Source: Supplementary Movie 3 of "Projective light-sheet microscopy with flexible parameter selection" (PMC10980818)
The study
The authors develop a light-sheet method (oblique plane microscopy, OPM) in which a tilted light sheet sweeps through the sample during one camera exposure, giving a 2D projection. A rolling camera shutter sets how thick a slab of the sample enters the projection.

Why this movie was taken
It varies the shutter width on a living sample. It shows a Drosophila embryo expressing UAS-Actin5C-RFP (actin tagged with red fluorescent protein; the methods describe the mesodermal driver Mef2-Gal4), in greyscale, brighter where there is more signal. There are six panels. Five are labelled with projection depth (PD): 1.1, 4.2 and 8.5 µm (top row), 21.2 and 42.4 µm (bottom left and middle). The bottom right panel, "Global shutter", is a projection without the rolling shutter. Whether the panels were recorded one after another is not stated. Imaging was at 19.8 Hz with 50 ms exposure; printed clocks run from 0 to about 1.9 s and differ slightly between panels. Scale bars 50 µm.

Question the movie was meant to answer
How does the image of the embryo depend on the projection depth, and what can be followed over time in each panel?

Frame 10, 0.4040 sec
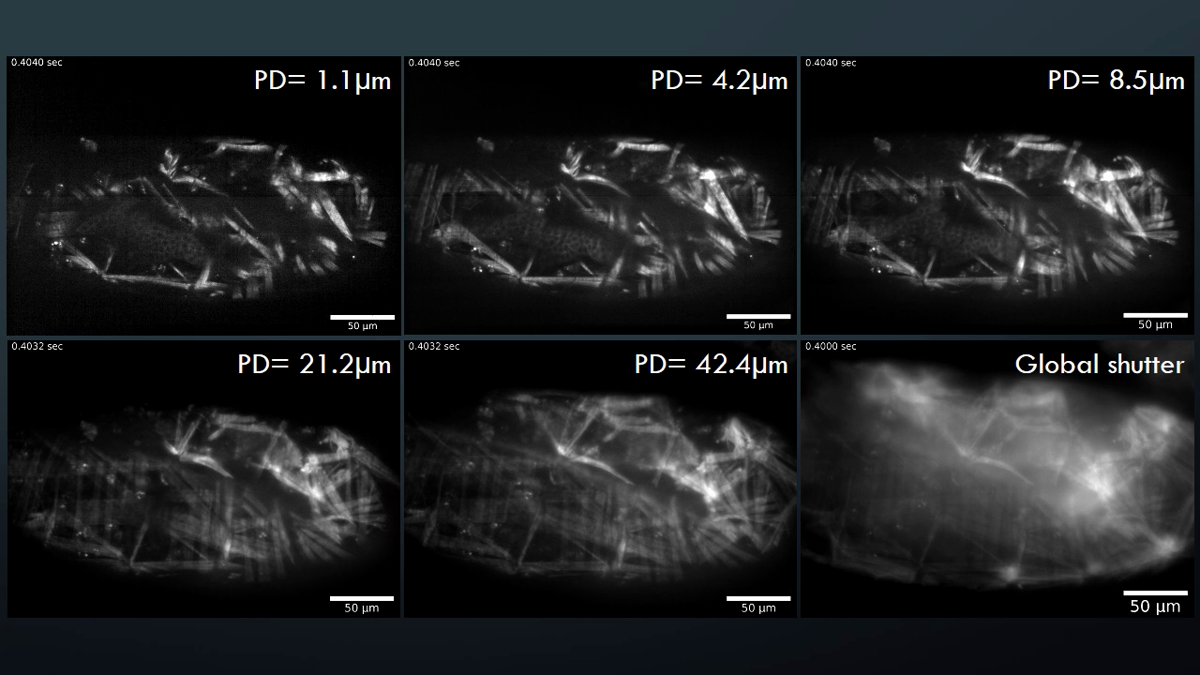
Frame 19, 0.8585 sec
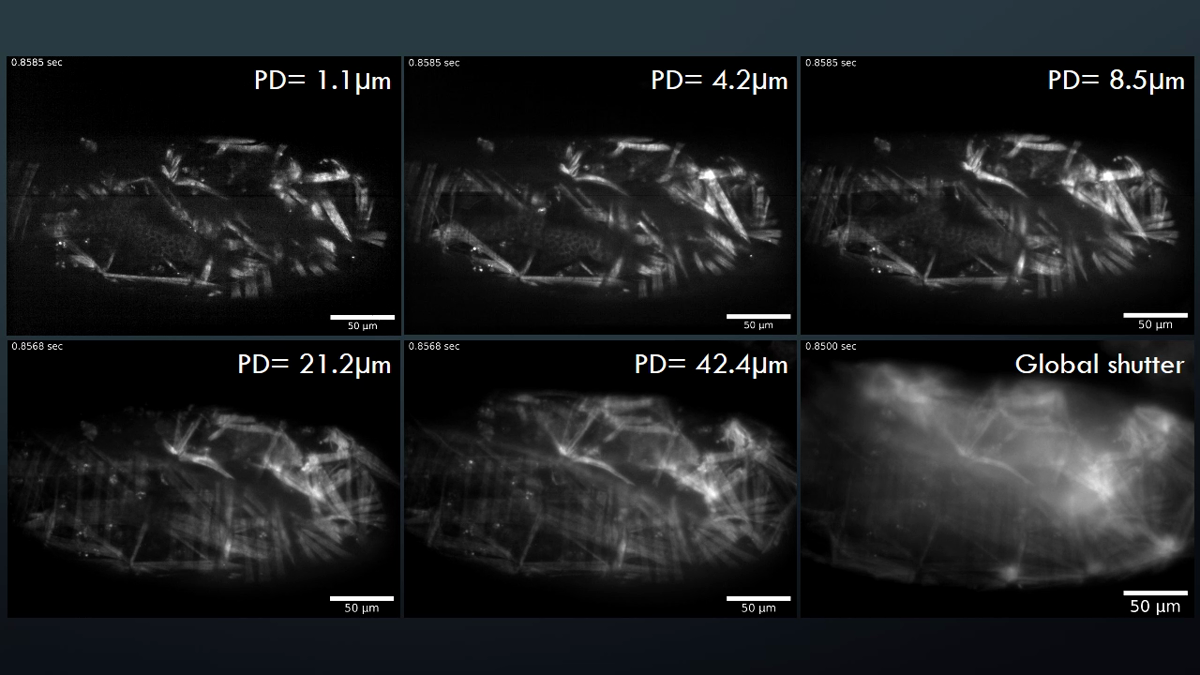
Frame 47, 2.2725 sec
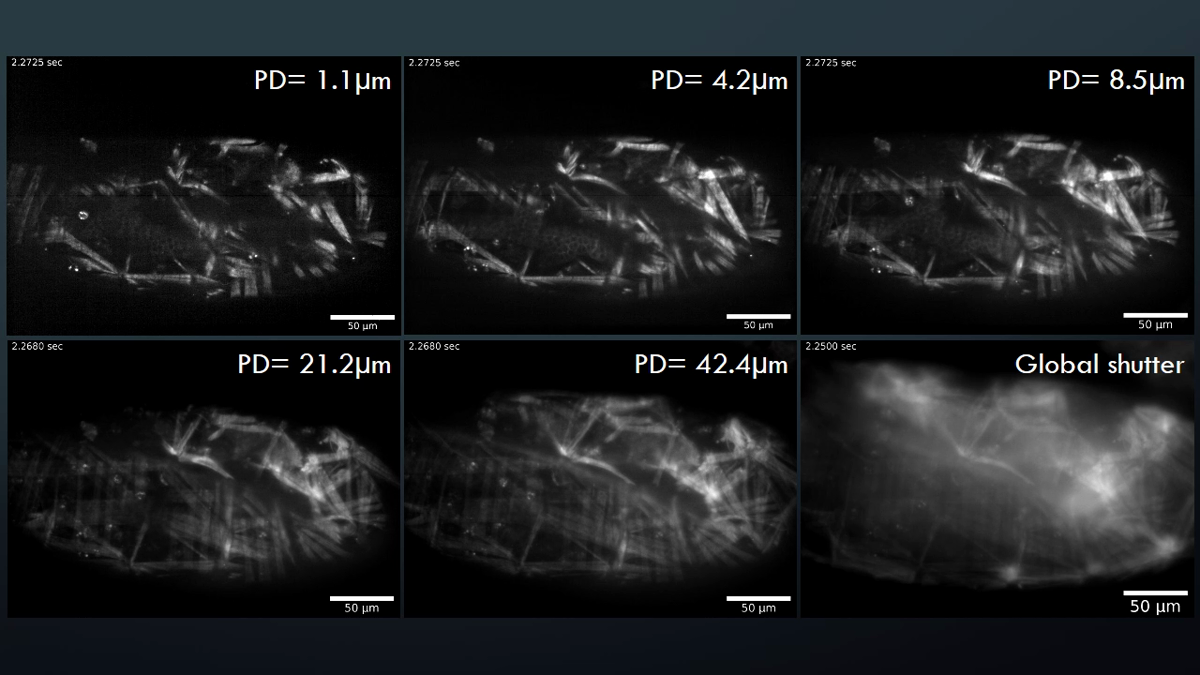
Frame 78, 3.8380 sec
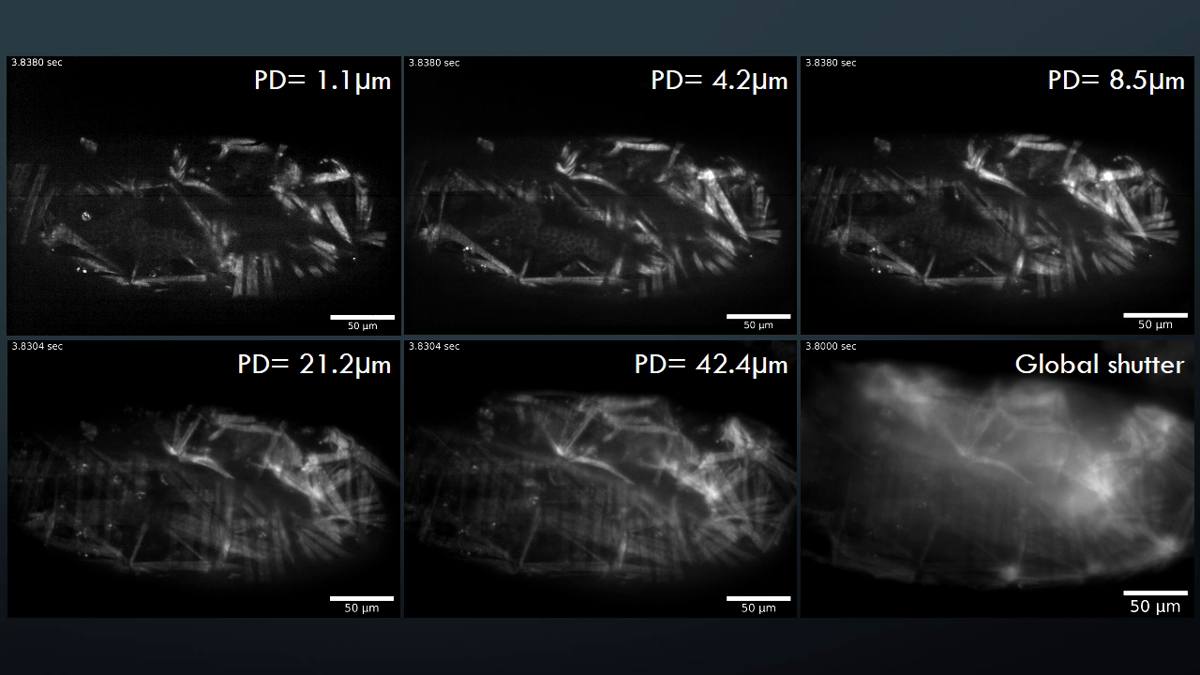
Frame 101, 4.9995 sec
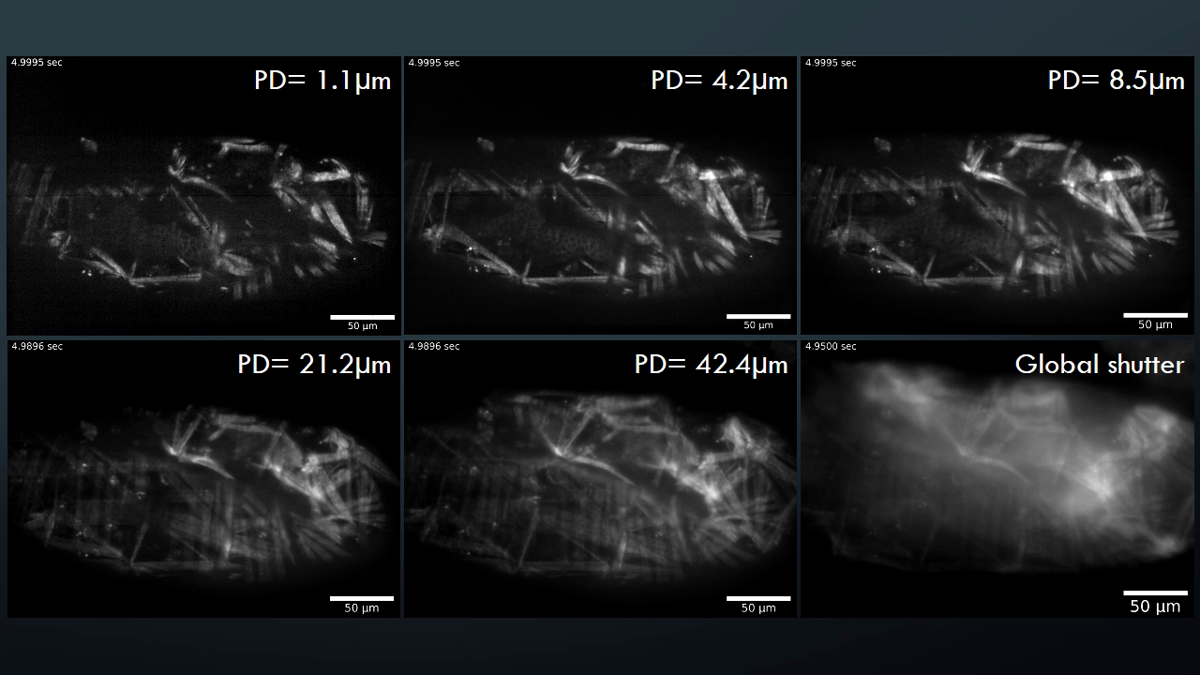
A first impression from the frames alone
Body wall slides up to about 20 µm past inner tissue that hardly follows. Seen: the junction behind the long strap and the rear wall travel about 20 µm, while the inner mesh keeps its pattern and shifts only a few micrometres. Known: in crawling insect larvae the gut can move out of phase with the body wall, and in some it moves ahead of it. Inference: if the mesh is gut, here it neither leads nor follows, which suggests loose coupling through the hemolymph before hatching. This mechanical separation may matter for how embryonic contractions load the gut.

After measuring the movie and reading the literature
Embryo's body wall slides past an inner organ
During one contraction of one unhatched fly embryo, the rear body wall moved about 20 µm while most of a honeycomb-patterned inner organ moved 7 µm or less, but the organ's front end kept up with its wall, and in a smaller movement in another panel the organ moved much as the wall did.

A late Drosophila embryo contracts inside its egg, and a thin optical slab shows its muscles and a faint honeycomb organ. The first reader said that the wall slid about 20 µm past tissue that hardly followed. What holds is narrower, and comes from one contraction in one embryo.

The test that would settle it, displacement in three dimensions with separate markers, cannot be done with this movie. In the 1.1 µm slab the organ's pattern changes with time, so tissue is also moving through the plane.

The wall motion is secure. The junction behind the long strap moved 19.8 µm and the upper wall about 17 µm, with a spread of a few micrometres over 48 tracking settings, while the head end stayed still. Motion falls towards the head: beside the front half of the organ the wall ended only 5-7 µm from its start, after first moving backwards. A rear-wall value should not be compared with mid-organ tissue.

Nine of ten points on the organ moved less than the wall alongside, ending between -1.8 and +7.0 µm. The tenth, at the front, ended at 7.5 µm and kept up. Local slip is therefore about 6-13 µm over most of the organ. Its upper edge, read without using the cell pattern, moved about 10 µm at peak against about 17 µm in the upper wall. A static camera pattern biases such tracking towards zero; subtracting it changes little, but the slip may be somewhat overstated. Thin lines at full wall speed also cross the rear of the organ and are unexplained.

The 4.2 µm panel speaks against a loose organ. There the wall moved about 3-6 µm and the organ 3-4 µm, equal to the wall below it and about three quarters of the wall above. An organ held near the still head end, in a body whose wall shortens unevenly, would behave like this without any special decoupling.

The gut label is doubtful. Units 4.3-4.6 µm apart fill a solid body, whereas gut lobes elsewhere in the paper are hollow and rimmed. Nervous tissue is my guess at even odds. Identity, hemolymph and gut loading are untested.

The paper shows this embryo only to compare projection depths, including in Supplementary Fig. 2. The nearest work opened, PMC4959844, describes gut moving ahead of the wall in crawling larvae. What is left as new is a lag before hatching, seen once: a modest case, worth a volumetric repeat.

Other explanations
(1) Geometry with no loose coupling: wall displacement is graded and reverses along the body, and an organ held near the head end would move little even if tethered. For: checks and front mesh point moving with its wall. Probability that it explains most of the shortfall: 0.4. (2) Section change: successive cells pass through a 1.1 µm slab and imitate a small shift. For: pattern loss, new muscles entering. Contributes 0.5; sole cause 0.15; needs volume data, which do not exist here. (3) Fixed camera pattern holds the tracker: present and biasing, little change on subtraction, outline also lags: sole cause 0.05, part of it likely. (4) Mesh is optical pattern or outside the animal: rejected, it deforms, its edge moves and it follows in the 4.2 panel (<0.03). (5) The first reader's gut decoupling through hemolymph: at most 0.2; neither gut identity nor hemolymph was tested.

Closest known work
Nearest opened: PMC4959844 (keyword passages), which describes the 'visceral piston' phase of Drosophila larval crawling, the gut moving with head and tail ahead of surrounding tissues, citing Heckscher 2012 and Simon 2010 (neither opened), and notes that data on gut-wall friction were absent. Same: inner organ moves independently of the wall. Differs: hatched crawling larva, gut, leading; here unhatched embryo, unidentified organ, lagging. PMC9199175 (keyword passages): piston phase in a model, no embryo organs. Not opened, listings only: PMC3631234 (embryonic peristalsis), PMC6176937 (MEF2 in embryonic mushroom-body neurons; it makes CNS signal conceivable, not shown). What is left as new: a measured lag of an inner organ in an embryo, n = 1 event. Searches in checks found no such measurement, in an open-access title and abstract index only.

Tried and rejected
Loop as three repeats: same clip. Unchained early-to-late matching: unreliable at the front, aliases at the rear. Fixed pattern as sole cause: rejected. 8.5 µm panel as replicate: too little motion at most points; its strap-end track failed forward-backward checking (3.8 px) and is not used. A blank-area track drifted up to about 2 µm in x and 4 µm in y, so y values and x values of 2 µm or less are not interpreted. Vertical edges of the outline jumped between neighbours and were discarded. Catch-up between panels: rests on by-eye notch positions and unknown panel order, so not claimed. Movies 5-7: viewed only; in Movie 7 rimmed gut lobes are squeezed and displaced with the constricting wall, which if anything speaks against a gut that stays put. 21.2, 42.4 µm and global panels not tracked.

